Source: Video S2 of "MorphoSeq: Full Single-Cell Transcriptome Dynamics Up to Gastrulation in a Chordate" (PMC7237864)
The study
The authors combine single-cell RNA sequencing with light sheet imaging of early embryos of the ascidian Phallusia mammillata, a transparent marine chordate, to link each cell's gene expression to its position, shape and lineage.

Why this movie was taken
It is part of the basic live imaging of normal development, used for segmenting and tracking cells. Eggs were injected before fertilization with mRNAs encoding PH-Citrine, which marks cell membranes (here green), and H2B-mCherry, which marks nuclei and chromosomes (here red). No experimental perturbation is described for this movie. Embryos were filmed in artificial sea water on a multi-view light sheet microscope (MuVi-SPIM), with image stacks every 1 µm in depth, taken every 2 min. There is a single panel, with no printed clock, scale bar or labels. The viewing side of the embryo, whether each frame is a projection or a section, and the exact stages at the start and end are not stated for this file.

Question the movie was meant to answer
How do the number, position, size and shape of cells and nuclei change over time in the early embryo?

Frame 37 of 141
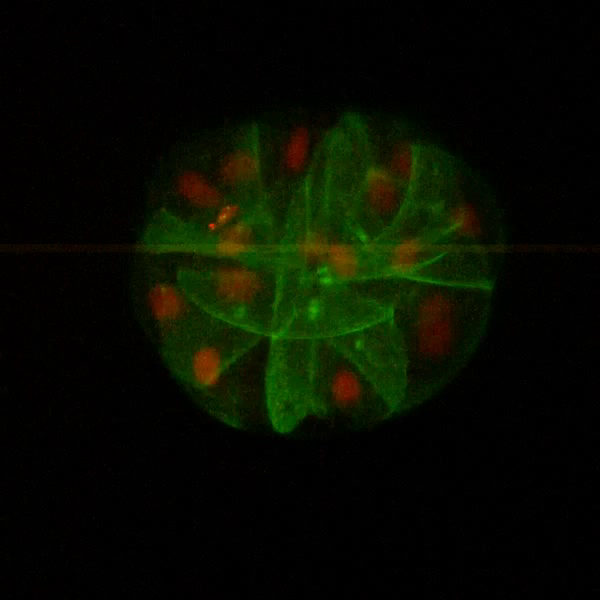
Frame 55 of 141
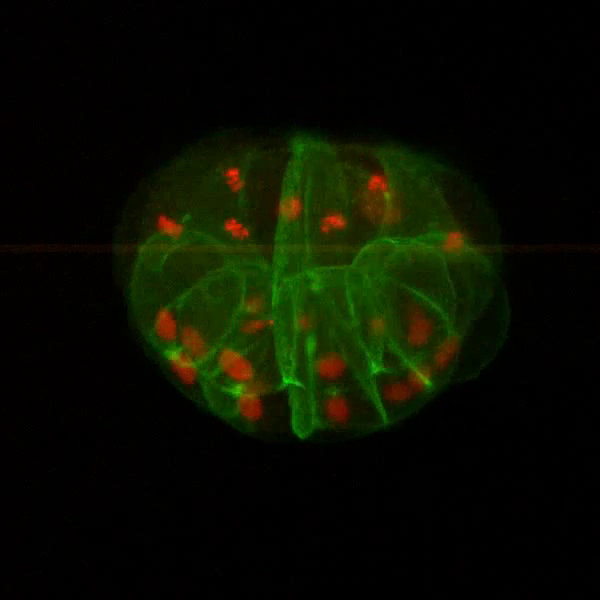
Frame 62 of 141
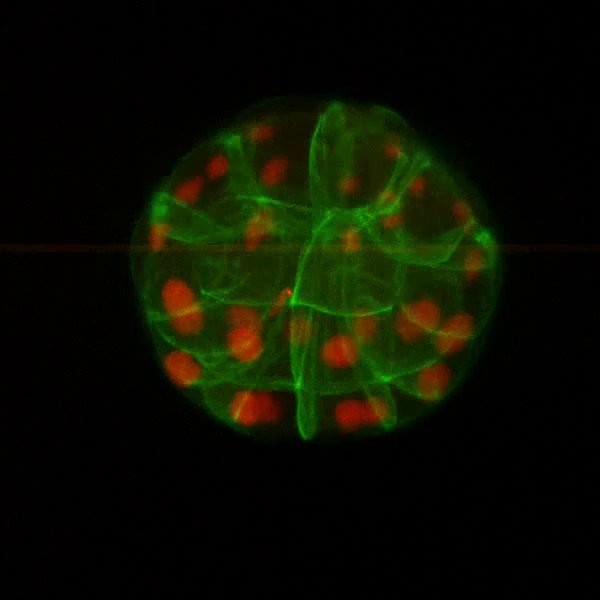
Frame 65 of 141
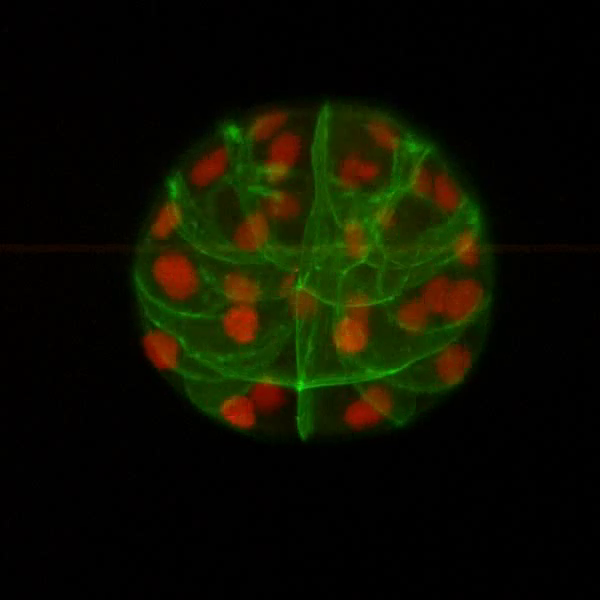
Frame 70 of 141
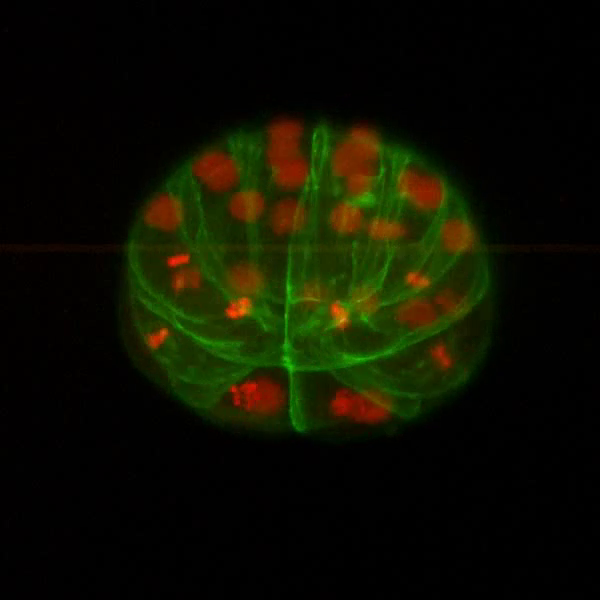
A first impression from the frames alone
One side of the midline tends to enter and leave mitosis first, round after round. Seen: left-hand cells are often ahead of right-hand cells. At the 8-cell division the left H2B masses are compact speckled clumps while the right ones are more diffuse (25). Left-hand cells again lead in the vegetal cells at 45, 69-70 and 95, and in the animal cells at 53, 81-85, 109-113 and 137-141. The paramedian animal pair shows this in two successive rounds: the left cell is in anaphase while its right partner is still single at 113, and the left is again ahead at 137-141. The lead is usually about 2-6 min. Counterexamples: the right flank condenses first at 78, and the sides look level near 49 and 73. Known: ascidian cleavage is described as bilaterally near-symmetric. Inference: a small clock difference set at the two-cell stage (unequal cytoplasm, injected mRNA or cell size) and inherited by all descendants would give a persistent lead without new patterning. A temperature or light-dose gradient across the sample, or side-dependent image contrast, could mimic it. Which embryonic side is image-left is unknown.

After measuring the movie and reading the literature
One side divides slightly ahead near midline
In one filmed sea-squirt embryo, most of the scored cells just left of the midline in the picture (8 of 9 pairs) split about one frame, roughly 2 minutes, before their right-hand partners, but cells farther out tied or reversed and a second filmed embryo showed no such lead near the midline.

The tests that would decide this finding could not be run: 3D tracking of all mirror pairs, several embryos, reversed mounting, and lag against two-cell volume. The weaker checks available did not support an inherited whole-side clock.

What is seen is narrower. Near the midline, the image-left cell separated its chromatids first in 8 of 9 scored pairs, usually by one distinct frame, about 2 min. The ninth tied at 85. Examples are 58 vs 59 in the 16-cell animal pairs and 72 vs 73 in the 32-cell vegetal pair. Over all 17 pairs scored after the 8-cell stage, left was first in 10, five tied and two were right first. An automatic signal put the right side 0.76 frame behind in the medial band. Pairs were chosen by hand and not blind, and the blob measure makes errors in condensing nuclei, so pictures were needed to read it.

Evidence against a side-wide lead is substantial. At the 8-cell division the left chromatin looks more condensed at 25, but all cells are in anaphase at 28. Vegetal pairs tie at 48, 49, 73 and 75. On the animal flank the right cell goes first at 83 vs 84 and about 108 vs 110, and condenses first at 52, although rolling makes flank identities uncertain. A lead of up to 6 min is not established: the file repeats about every 11th frame and holds one image over 111-114.

Video S1 has no medial lag (-0.13 frame) and mixed order by eye, though its flank and whole-side signals are offset left-first. In Video S3 the sides furrow within a frame.

I favor a small offset among medial cells of this embryo. Local variation, timing skew inside each 2-min acquisition, and contrast or roll remain possible. The cause is untested. The area ratio between halves wanders from 0.91 to 1.12, so neither cell size nor a two-cell origin is supported.

The source paper uses bilateral symmetry as a control; I found no division timing by side in the text read or in Figures 4, S3 and S4. Figures 5 and S6 were not opened. The nearest opened papers report animal-vegetal asynchrony in ascidians and the larger first blastomere dividing first in humans. What remains as new is a one-frame order in nine pairs of one embryo, of low interest until several segmented embryos are compared.

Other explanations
1. Local cell-to-cell or regional variation, not a side-wide offset, about 30%. For: 5 ties and 2 right-first among 17 scored pairs, plus the far-right condensation at 52. Against: same sign in 8 of 9 medial pairs.

2. Timing skew within each 2-min time point (planes and the 0/90 degree views are taken at different moments), about 12%. For: the lag is one sampling step. Against: dual illumination and detection are simultaneous, and a right-first flank does not fit a simple left-right scan. The scan axis relative to the picture is unknown, so it is not excluded.

3. Contrast, depth and embryo roll, about 13% as the main cause. For: right half often dimmer and blurrier; the frame-25 difference is condensation only. Against: chromatid separation is offset in later rounds.

4. Temperature or light gradient: untestable here; no orientation control. Video S1 has no medial lag but is mounted differently. It could also produce the best reading.

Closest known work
PMC11151110 (opened by passages; nearest in kind): in human embryos the bigger of the first two cells divides first, n = 83. Same: order between the two early halves. Differs: one division, size-linked; here it is later divisions in one ascidian embryo, with no usable size link.
PMC5319837 (opened by passages; nearest organism): Phallusia embryos, animal-vegetal asynchrony from the 16-cell stage; no left-right timing in the passages returned.
PMC7237864 (source, opened by passages): same movie; no side-to-side timing found.
PMC12169852 (opened by passages): synchronized ascidian division rounds; no side comparison in the passages returned.
PMC4690324, PMC8276506: search abstracts only, not opened.
Guignard et al. 2020 (Phallusia invariance) is recalled from memory, not found by search, not tested; it may already contain such timings.
Left as new: only a one-frame order in 8 of 9 medial pairs of one embryo.

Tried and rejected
Whole-side and flank cross-correlation: affected by contrast, overlap and roll; the whole-side windows drift 0, 1, 2, 2, 3, which I do not read as a growing lag because the medial windows do not. Area as size proxy: 1.08, 1.00, 1.01, 1.12, 1.09, 0.91 at frames 5-33, unstable. Anaphase at 113: part of the held image 111-114. My first report left out the near-midline 85/85 pair because the right cell's division plane is near the midline; it is now counted as a tie. Not done: blind rescoring, 3D tracking, scoring of every pair.

